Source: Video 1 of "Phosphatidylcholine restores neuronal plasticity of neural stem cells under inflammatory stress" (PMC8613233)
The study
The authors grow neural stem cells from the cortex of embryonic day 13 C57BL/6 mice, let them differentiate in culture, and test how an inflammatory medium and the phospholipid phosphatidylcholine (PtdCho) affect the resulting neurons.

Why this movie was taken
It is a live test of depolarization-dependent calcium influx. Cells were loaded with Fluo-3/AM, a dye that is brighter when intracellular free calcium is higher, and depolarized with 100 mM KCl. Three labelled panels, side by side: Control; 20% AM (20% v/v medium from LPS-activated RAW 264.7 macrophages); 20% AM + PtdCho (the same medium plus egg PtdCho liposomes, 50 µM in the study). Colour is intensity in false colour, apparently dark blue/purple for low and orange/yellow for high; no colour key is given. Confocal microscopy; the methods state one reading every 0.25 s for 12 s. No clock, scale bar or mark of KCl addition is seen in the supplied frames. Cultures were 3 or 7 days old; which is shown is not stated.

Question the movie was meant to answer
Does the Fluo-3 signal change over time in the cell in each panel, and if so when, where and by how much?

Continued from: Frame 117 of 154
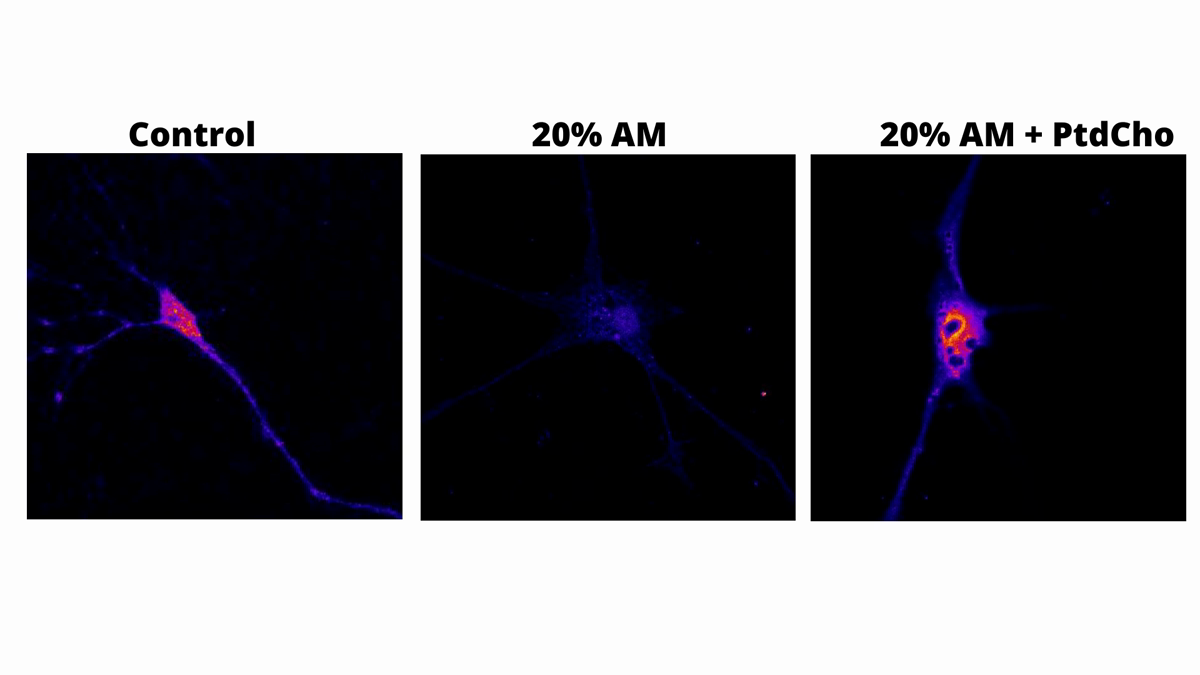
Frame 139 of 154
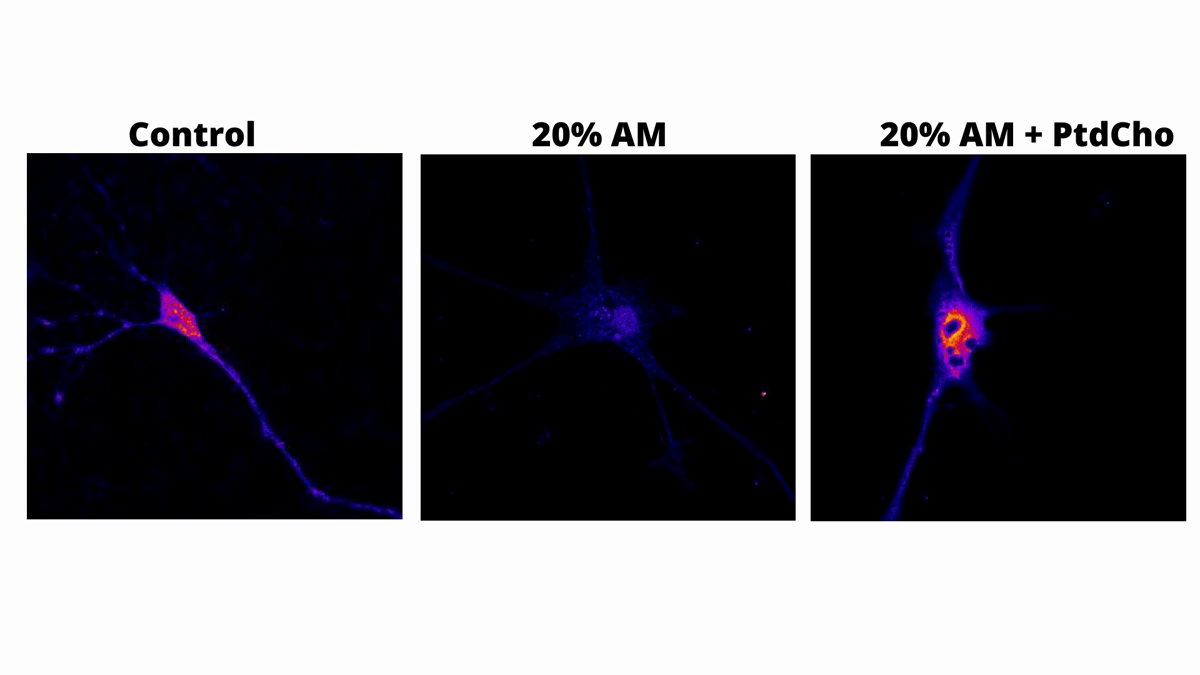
The 20% AM cell continues its slow Fluo-3 rise. Its probable nucleus gains another 15%, reaching about 30% above its opening level, and its cytoplasm and processes gain about 7%. The cell is still dim overall, but weak dye loading would lower the brightness without hiding this relative change, so it should no longer be called a non-responder. The rise is stronger in the nucleus than in the processes, so calcium entering everywhere at once explains it less well than a slow central accumulation, although a gradual shift of plane toward the nucleus cannot be excluded.

The 20% AM + PtdCho cell rises too, by about 5% in its perinuclear cytoplasm and a little more in its processes. Sustained entry or slow clearance could maintain this. Dye trapped in organelles, a known problem with AM-ester dyes, could contribute to the fixed perinuclear pattern, but does not readily explain a gain in the processes.

The Control cell's soma and neurites hold steady and equally sharp. That supports a balance between calcium entry and removal, or a return close to rest, and argues against strong bleaching.

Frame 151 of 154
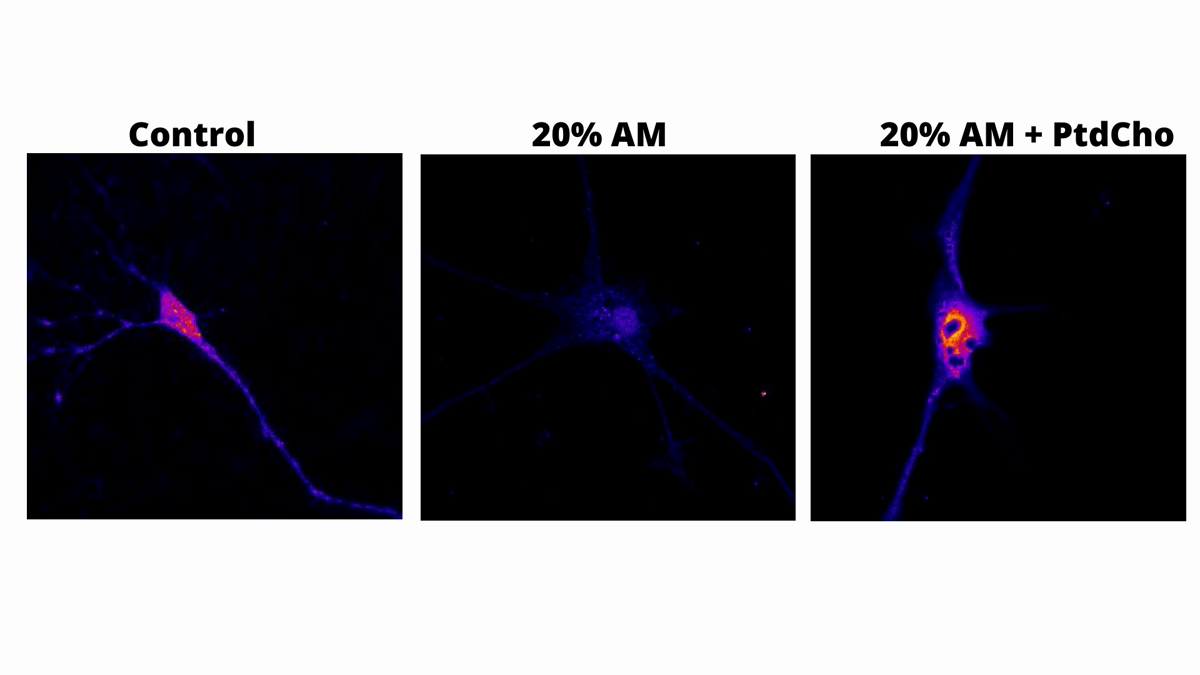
The movie ends with the Control cell steady and the two AM cells still gaining Fluo-3 signal slowly. The Control soma and neurites barely change. The 20% AM cell's probable nucleus gains another 3–4%, ending about 35% above its opening level, with its cytoplasm nearly 20% above. The 20% AM + PtdCho cell's perinuclear cytoplasm gains 2–3% and ends at about 2.6 times its opening level; its processes, also still rising, are up by about a third in the upper one and four-fifths in the lower. If KCl is still in the bath, continued elevation would be expected, because high potassium keeps neuronal calcium raised for as long as it is applied (PMC7711227).

Taken together, the 20% AM + PtdCho cell shows the largest sustained rise, partly confounded by the dark spaces that appeared with it. The 20% AM cell shows a dip and then a small, slow rise. The Control cell shows the biggest swings, but they follow focus, and only a modest somatic rise survives a matched comparison. With one cell per condition, PtdCho supporting a stronger response to depolarization in inflammatory medium is compatible with this movie, while weakened entry in AM relative to Control cannot be shown from it.

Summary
Potassium depolarization should open voltage-gated calcium channels, so calcium enters and Fluo-3 brightens; pumps, exchangers and organelles then remove it. Times are frame numbers. The movie holds 36 different images, each shown for four or five frames, so its steps are not biological; at one reading per 0.25 s it would span about 9 s.

The Control cell starts with a bright soma, shifts sideways, loses focus and is nearly dark by frames 40–61. It reappears at frame 66 looking as it did at frames 19–23, and its soma jumps at frame 74 while its distal process blurs. The soma then dims as the processes sharpen, and is steady from about frame 100.

The two AM cells are flat until frame 36 and change together at frames 40–44. The 20% AM + PtdCho soma gains dark, rounded spaces, its cytoplasm doubles by frame 44, and soma and processes keep rising to the end. The 20% AM cell dims by about a quarter in its probable nucleus, then rises slowly from about frame 60 to 35% above its start.

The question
The movie answers this partly; sizes are on the display scale, not calcium concentrations. The 20% AM + PtdCho cytoplasm around the spaces rises about 2-fold by frame 44 and 2.6-fold by 151; its processes rise by about 35–80%. The 20% AM cell dips at frames 40–53, then gains about 75% in its probable nucleus and 50–60% in its cytoplasm from the low point, but only 35% and nearly 20% over its start. The Control soma's 4.6-fold jump at frame 74 is mostly focus: when the neurites match the opening frame, at frame 87, the soma is only about 22% brighter, and the later level is about 10% above matched frame 6. Unmarked KCl addition, focus shifts and one cell per condition prevent a firm measure of calcium influx or a treatment effect.

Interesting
The 20% AM + PtdCho soma's dye-poor spaces appear within one or two readings, as the signal rises, and the large oval becomes less than half as bright inside as before. They could be vacuoles swelling in high potassium, lipid droplets formed from the added phospholipid, or existing organelles revealed by a new optical section. I am confident they exclude dye but unsure what they are. BODIPY 493/503, LAMP1 and nuclear staining, z-stacks, and osmotically matched and liposome-only controls would distinguish these.

Both AM cells change in the same reading, in opposite directions. KCl arriving at a fixed reading is the simplest explanation, with moderate confidence; debris dims with the 20% AM cell, so part of its dip is optical. An inert reference dye in the KCl solution would mark its arrival.

The 20% AM cell's slow rise is strongest in its probable nucleus. This could be slow calcium entry, store release or a drifting plane; I favour a real but small calcium rise, with low to moderate confidence. Ratiometric imaging with nifedipine, calcium-free KCl and dantrolene would test it.

